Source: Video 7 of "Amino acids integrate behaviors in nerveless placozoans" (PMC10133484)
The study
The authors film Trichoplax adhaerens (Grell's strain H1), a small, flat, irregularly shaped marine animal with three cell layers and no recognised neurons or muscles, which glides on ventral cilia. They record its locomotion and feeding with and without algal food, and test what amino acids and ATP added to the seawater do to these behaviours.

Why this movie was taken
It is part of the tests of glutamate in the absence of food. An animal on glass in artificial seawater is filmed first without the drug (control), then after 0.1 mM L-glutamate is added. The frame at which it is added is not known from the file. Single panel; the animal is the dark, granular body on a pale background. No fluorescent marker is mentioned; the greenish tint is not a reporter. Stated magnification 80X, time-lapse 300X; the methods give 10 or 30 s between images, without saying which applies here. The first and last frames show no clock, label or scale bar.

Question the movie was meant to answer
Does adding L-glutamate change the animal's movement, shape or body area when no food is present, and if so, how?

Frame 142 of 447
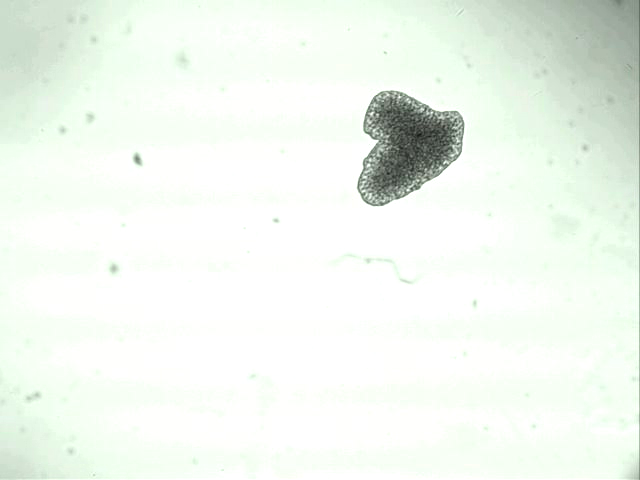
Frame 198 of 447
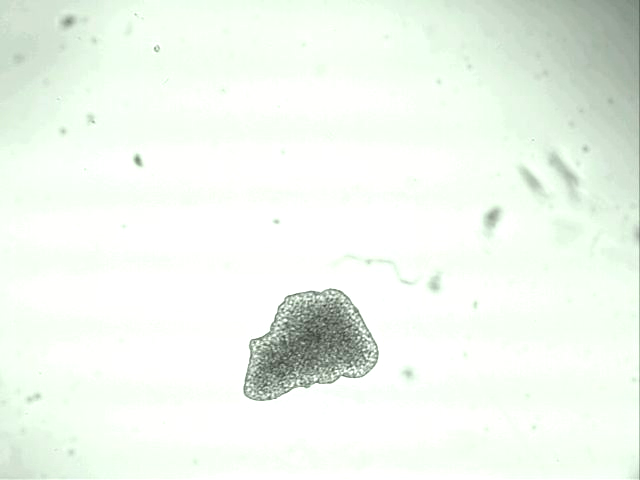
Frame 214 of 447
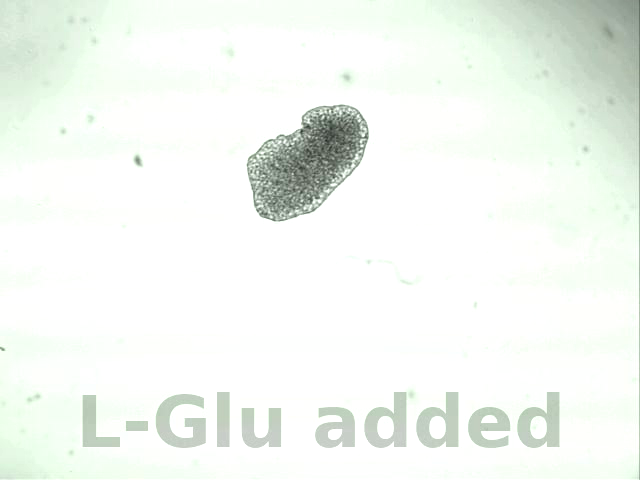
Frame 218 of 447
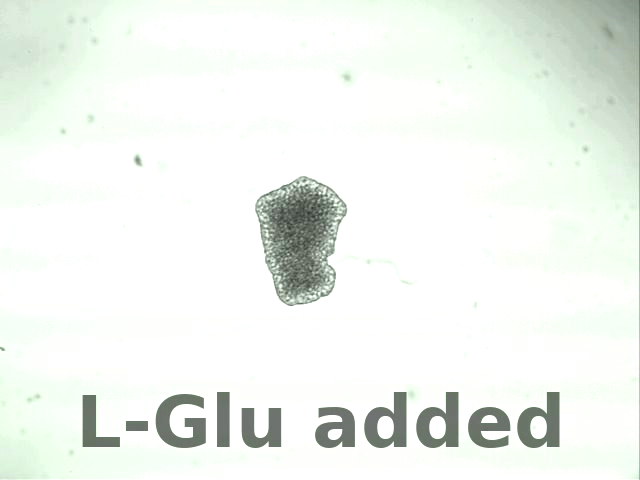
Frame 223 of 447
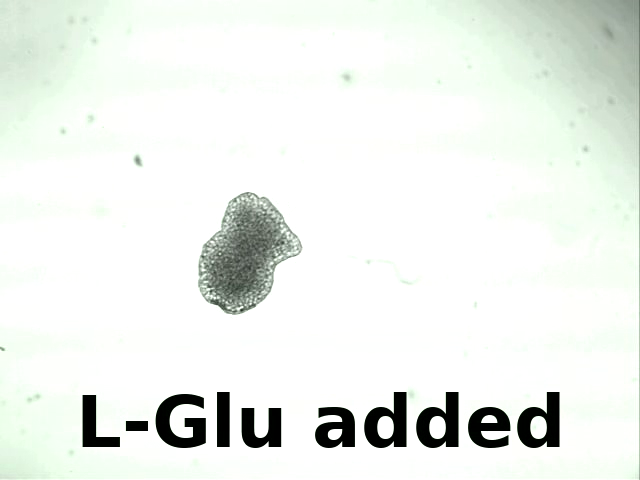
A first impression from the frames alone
Full feeding-like stop-and-flatten without visible food or labelled drug. The untreated animal stops, loses its dense centre, grows a toothed rim and spreads to just over twice its gliding footprint, then regathers. Its form is close to the later glutamate episodes, so the motor programme needs neither labelled glutamate nor visible algae. In other work, spontaneous pauses with spreading edges occur without lipophil secretion. Glutamate may therefore raise the probability of an existing programme rather than create a new act (inference).

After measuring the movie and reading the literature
Animal flattens as if feeding before glutamate
Once before the glutamate caption, one placozoan on apparently bare glass stopped, spread to about twice its area for a few minutes and drew together again, as the paper itself says untreated animals occasionally do.

Three things the interpretation needs cannot be tested here: whether the glass was free of residue, whether digestive secretion occurred, and when glutamate was added, other than by caption. Fig. 4B answers part of this with independent control animals.

Placozoans feed by stopping, flattening over algae and digesting them externally. The first reader saw a similar act in an animal on glass before the glutamate caption. It is there, once, in one animal. Up to frame 167 the animal glides as a compact dark body of about 10,000 pixels, with no slow frame. From frame 168 it halts, its dense centre thins, its rim becomes scalloped and its outline grows smoothly to 1.95-2.00 times the gliding area by frames 180-181. It regathers by frame 198. The caption appears at frame 212, the next stop starts near 240, and later spreads reach up to 2.6 times. In the untreated spread the rim is nearly still while parts of the interior shift, but matching in the centre is too poor to call this churning.

Some measurements give pause. Frame 168 is also where the dish was recentred, so the onset is not seen. A spread followed only 1 of 7 usable cuts, which makes disturbance unlikely without excluding it. Afterwards the animal was about 25% larger, paler and slower (14.0 against 21.8 pixels per frame) until the 212 cut. Incomplete recovery could suggest early glutamate, but after that cut the animal is compact and faster before it responds. No algae or cleared patch are visible, unlike the filaments in S2, but a thin film cannot be excluded.

The core reading, that neither labelled drug nor visible food is needed, is the authors' own. They write that reduced feeding-like cycles of the same type occur occasionally on clean glass without any substance. Fig. 4B marks four such cycles in three of eight animals before drug, by my count. Senatore and colleagues had described spontaneous pauses without food, with spreading edges and no lipophil release, and said solitary animals rarely pause.

'Full' feeding-like is too strong, since digestion was not seen and the authors call these cycles reduced. A shared motor programme, and glutamate raising its probability, remain inferences consistent with Fig. 4. None of the other movies opened could test recurrence. In sum: a real instance, one of one, of a behaviour already reported and plotted in this paper.

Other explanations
1. Unseen food residue or surface film (about 7%). For: bare-looking glass cannot exclude a thin film; streaks and specks enter the view at frame 155. Against: no visible algae or cleared patch, unlike S2.
2. Disturbance from moving the dish at 167/168 (about 5%). For: timing. Against: a spread follows within 12 frames in only 1 of 7 usable cuts (30, 81, 140, 155, 168, 212, 421; 394 excluded because the animal was already spread), and the area is already up at 168. One event cannot exclude it.
3. Glutamate already present before the caption (about 3%). For: the caption is the only record; cuts at 155 and 168 could hide an addition; afterwards the animal stayed larger, paler and slower (14.0 against 21.8 px/frame) until the 212 cut. Against: the caption starts at the 212 cut, after which the animal is compact and gliding faster (27.9) before a separate response; control cycles are reported independently.
4. Focus, exposure or splice artefact: rejected; the outline changes smoothly over 168-198 and fixed debris stays sharp.

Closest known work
PMC10133484 (source, opened): nearest; same phenomenon and preparation, stated and plotted. Left as new: only the measured course of one unmentioned episode in S7.
PMC5612019, Senatore et al. 2017 (opened at passages): spontaneous pauses without food, edges gradually spread, slow elliptical interior movements, no churning or lipophil secretion. Differs: mostly animals in groups; no two-fold area curve in the passages read; solitary animals rarely paused.
PMC4558020, Smith et al. 2015 (opened at passages): pauses on algae with still rim, central churning and lipophil lysis.

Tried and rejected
First segmentation by background subtraction failed as illumination and stage shifted; replaced by texture masks. One script returned nothing and was rerun smaller. Area tracking in S1 and S3 was spoiled by drawn tracks and is not used. Interior versus rim matching shows more interior motion in control and glutamate spreads, but in some pairs only 5-21% of central pixels match, so it cannot tell churning from slow elliptical motion or decorrelation. My earlier statement that the animal returned to fast gliding was wrong and is withdrawn. Stage movement as trigger was tested and not supported.

